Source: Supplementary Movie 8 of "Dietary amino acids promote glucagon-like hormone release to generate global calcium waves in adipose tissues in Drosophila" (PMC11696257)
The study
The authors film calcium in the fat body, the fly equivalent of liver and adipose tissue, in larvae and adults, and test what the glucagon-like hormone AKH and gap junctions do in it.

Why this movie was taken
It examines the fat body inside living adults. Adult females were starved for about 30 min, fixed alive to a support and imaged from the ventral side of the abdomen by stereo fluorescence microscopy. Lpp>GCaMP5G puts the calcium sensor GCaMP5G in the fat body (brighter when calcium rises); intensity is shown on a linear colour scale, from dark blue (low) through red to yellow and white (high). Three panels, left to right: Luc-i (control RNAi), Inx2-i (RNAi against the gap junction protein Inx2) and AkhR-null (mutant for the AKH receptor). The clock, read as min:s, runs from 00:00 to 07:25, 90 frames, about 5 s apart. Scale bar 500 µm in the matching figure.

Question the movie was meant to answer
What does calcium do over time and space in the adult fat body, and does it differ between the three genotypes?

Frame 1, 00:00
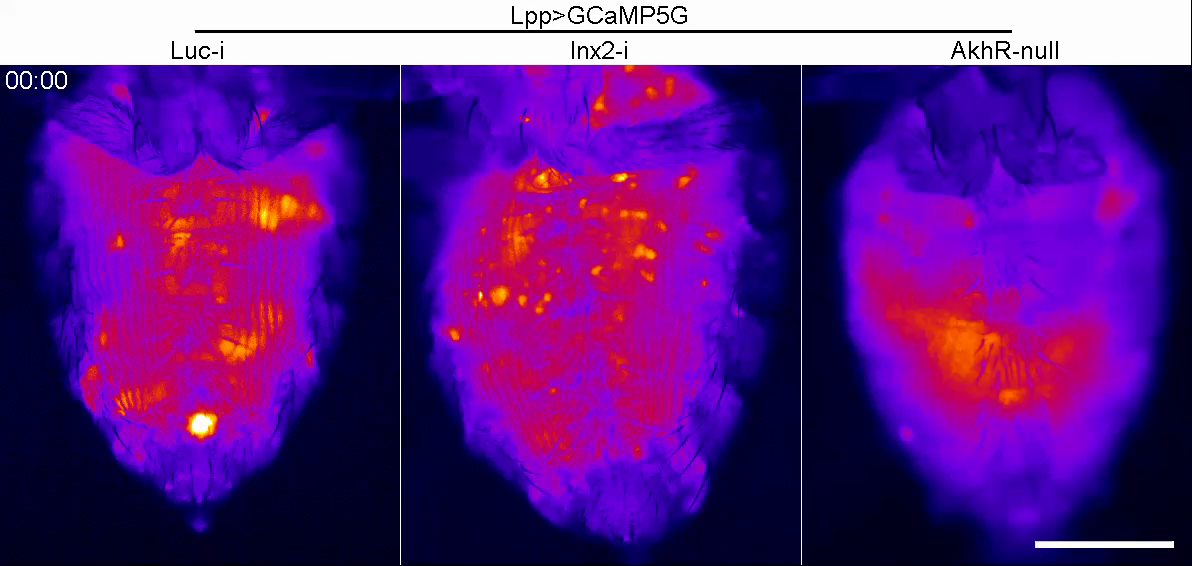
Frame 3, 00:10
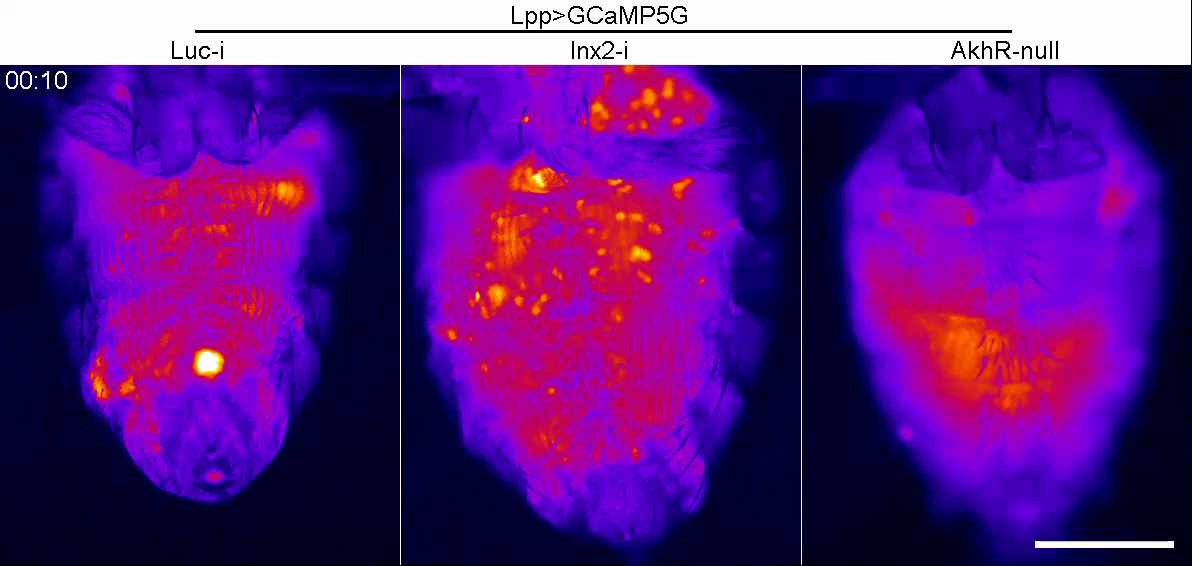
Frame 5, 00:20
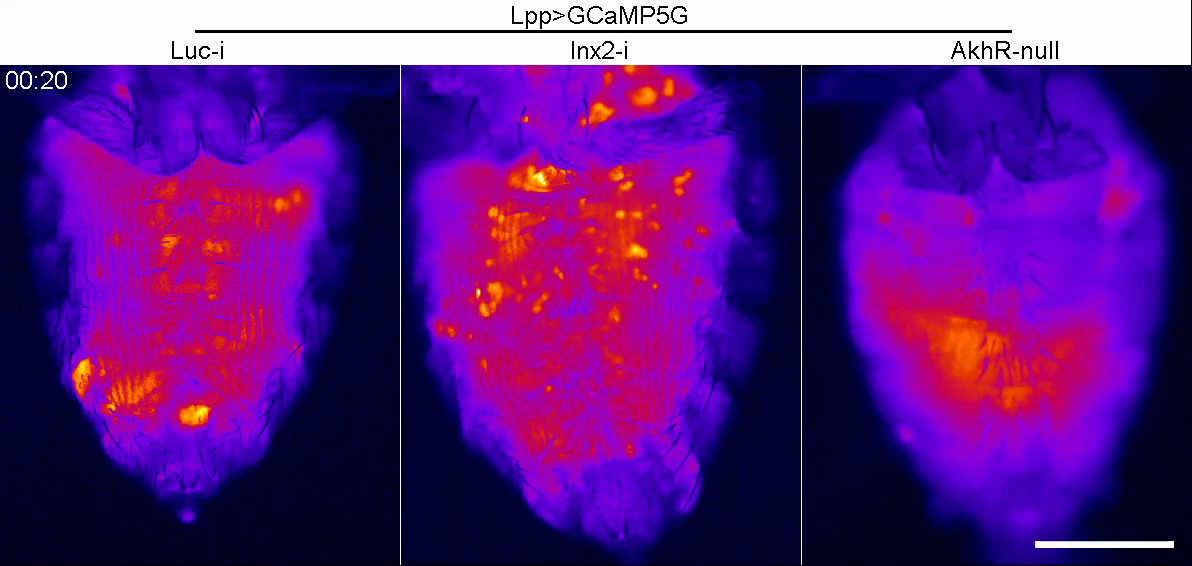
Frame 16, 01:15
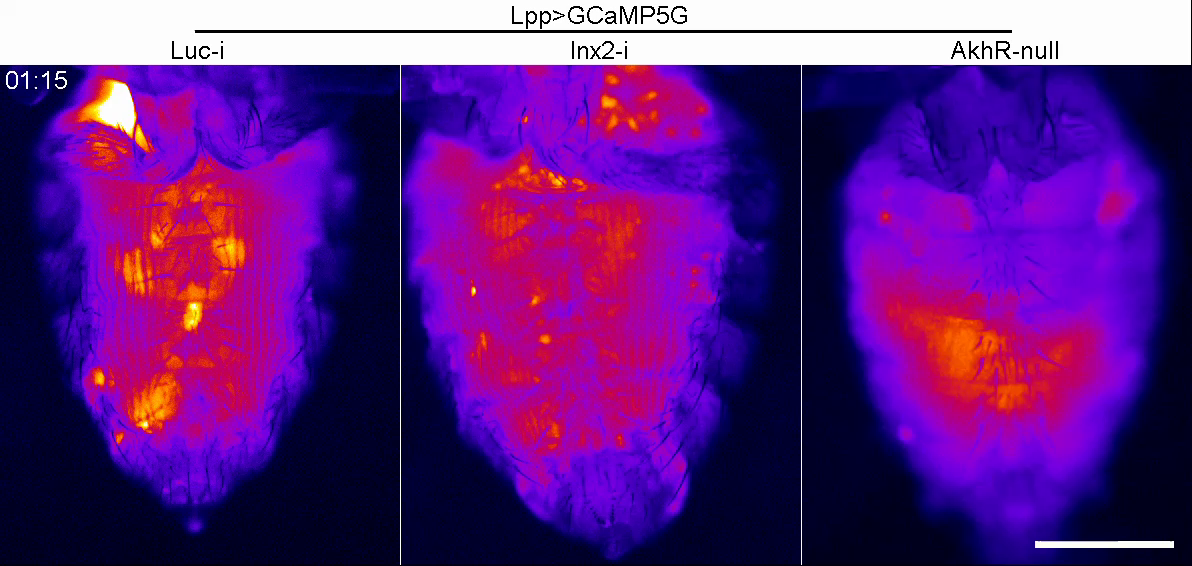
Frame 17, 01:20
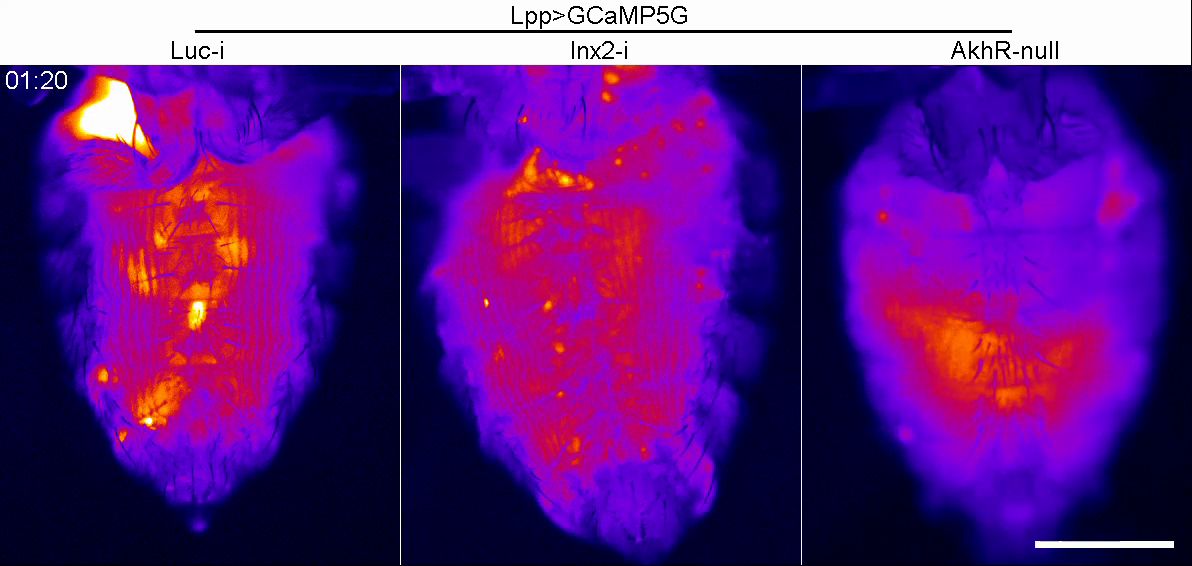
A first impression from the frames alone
Sites with reduced coupling switch off sooner than coupled territories: Inx2 may prolong calcium elevation as well as spread it. Frames: in the control, the weaker-side posterolateral patch stays raised from about 00:00 to 01:50, and the stronger side stays raised with shifting cores from about 02:10 to 06:20. Most Inx2-reduced spots clear in about half a minute, except one unusual persistent spot. Inference: coupled cells may keep re-exciting each other, or share IP3, so that the territory holds a minutes-long plateau while an isolated cell gives one short transient. If so, gap junctions would set calcium dose per cell as well as wave spread. Alternatives: control patches may be several successive cells blurred together, and there is only one fly per genotype.

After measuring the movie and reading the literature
Calcium events look shorter in uncoupled adult fat
In 2 of 2 pairs of adult fly fat recordings, cell-sized spots stayed high in calcium for less time when the gap-junction protein Inx2 was reduced (about 45-49 seconds against 65-93 in controls), but each pair is one preparation per genotype, and the same paper's pooled larval data go the other way.

In fly fat body, calcium rises in response to the hormone AKH and can spread through gap junctions. The first reader proposed that reducing Inx2 also makes each rise end sooner, since lit control territories lasted minutes and Inx2-reduced spots about half a minute.

Three things speak against this. First, the minutes-long plateau is not there: in the most active control territory single sites stayed above half maximum for a median of 60 s (n=454 runs), so the territory lasts because sites take turns. Second, the paper plots event width for cultured larval fat and finds wider events after Inx2 knockdown (Supp. Fig. 7D; Fig. 5H, stage not named). Third, each movie shows one preparation per genotype, so the cause cannot be tested here.

A smaller difference remains, in 2 of 2 adult pairs. In Movie 8, cell-sized events lasted 65 s in the control (123 events) and 45 s in the knockdown (55 events), with 3 events in the receptor mutant. This is weak: a second detector gave 52 against 45 s, or at a lower threshold 51 against 46 s with equal fractions of long events. Movie 7, cultured adult fat that does not move, is stronger: 96 s over 388 objects against 47 s over 692. Single pixels agree, heavy blurring of the knockdown panel reached only 59 s, and the lag across 8 px is about 5 s. Regional medians nevertheless touch at 67 s.

The larval movies do not settle it. Movie 5 gives 112 against 92 s, opposite to the paper's pooled larval plot, and its control lies some 30 s above the pooled control; a single preparation can mislead by that much. Movie 6 gives overlapping distributions, and larvae overexpressing AKH have the shortest events of all, so coupling is not the only thing that sets duration.

What is seen is shorter events in two adult knockdown panels. What is untested is whether Inx2 causes this and how. Re-excitation is not favoured: sampled control events are single smooth peaks, and width rises only weakly with co-active area.

I saw no adult event width in the figures opened or the text read. The nearest opened results are the paper's own larval plot and a study in mouse cochlear cells, where one of two gap-junction blockers shortened responses. If real, adult fat would respond oppositely to the published larval result. Per-animal event widths from the authors' replicate adult recordings (Fig. 3I, K) would decide it.

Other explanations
1. Differences between preparations (temperature, AKH level, depth, health), about 40%. For: one animal or explant per genotype; Movie 5 departs from the paper's pooled larval values; wide regional spread in Movie 7 Luc-i. Against: same direction in two independent adult pairs, nearly twofold in Movie 7.

2. Optical mixing of light from lit neighbours in controls, about 15% as the main cause. For: wide-field optics; smallest Luc-i events in Movie 8 are 55 s; weak area-duration link. Against: blurring the Movie 7 Inx2-i panel to sigma 20 px gives 59 s, not 93 s. This blur is lateral only and does not model out-of-focus depth.

3. Movement, cut-off events or detector bias, about 5% as the cause of everything. It could explain the Movie 8 difference by itself, since the two detectors disagree, but not Movie 7, where the tissue is still.

Not exclusive: long territory lifetimes come from successive cells firing. Shown for Movie 8; this meets part of the reader's own refutation condition.

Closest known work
Nearest: PMC11696257 (source, opened). Same tissue type and knockdown; per-oscillation FWHM in larval culture, longer with Inx2-RNAi. Left as new: adult event duration, with the opposite sign, from one preparation per genotype. PMC10342047 (opened, passages): in mouse Deiters' cells carbenoxolone shortened half-height duration and reduced amplitude, octanol did nothing; same sign for one blocker of two, and CBX may inhibit IP3R. PMC8601605 (opened, passages): wing disc model and imaging; signal width tied to k_tau and tau_max, gap-junction strength to propagation; no Inx2 per-cell duration in the passages read. PMC5317010 (opened, passages): carbenoxolone stops disc oscillations; no duration result seen. PMC13204437 (highlights only, not opened): Cx43 coupling in mouse perivascular adipocytes regulates norepinephrine-induced calcium responses; the nearest adipose lead, duration unchecked. PMC11213180 (preprint of source) not opened.

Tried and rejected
TV-L1 registration gave no output, replaced by a faster flow. Movie 8 site detection without background subtraction: rejected because over half of Inx2-i events are cut off and static texture moves through sites. Large-area Inx2-i 'events' in Movie 8 (n=17, 20 s) look like abdominal movement (inference); they are included in the amplitude >30 pool. Clock pixels in Movie 7 removed without effect. Movie 6: moving larvae, overlapping distributions, 90th percentile longer in Inx2-i (81 against 74 s at 4 px, 96 against 76 s at 12 px). Movie 5: relative-prominence re-measurement still 114 against 92 s, while its autocorrelation half-times do not differ (50 against 50-55 s); in Movie 7 they do (55 against 30-35 s). Dose and duty estimates (0.32 against 0.18) were not used as evidence because display scaling may differ between panels.

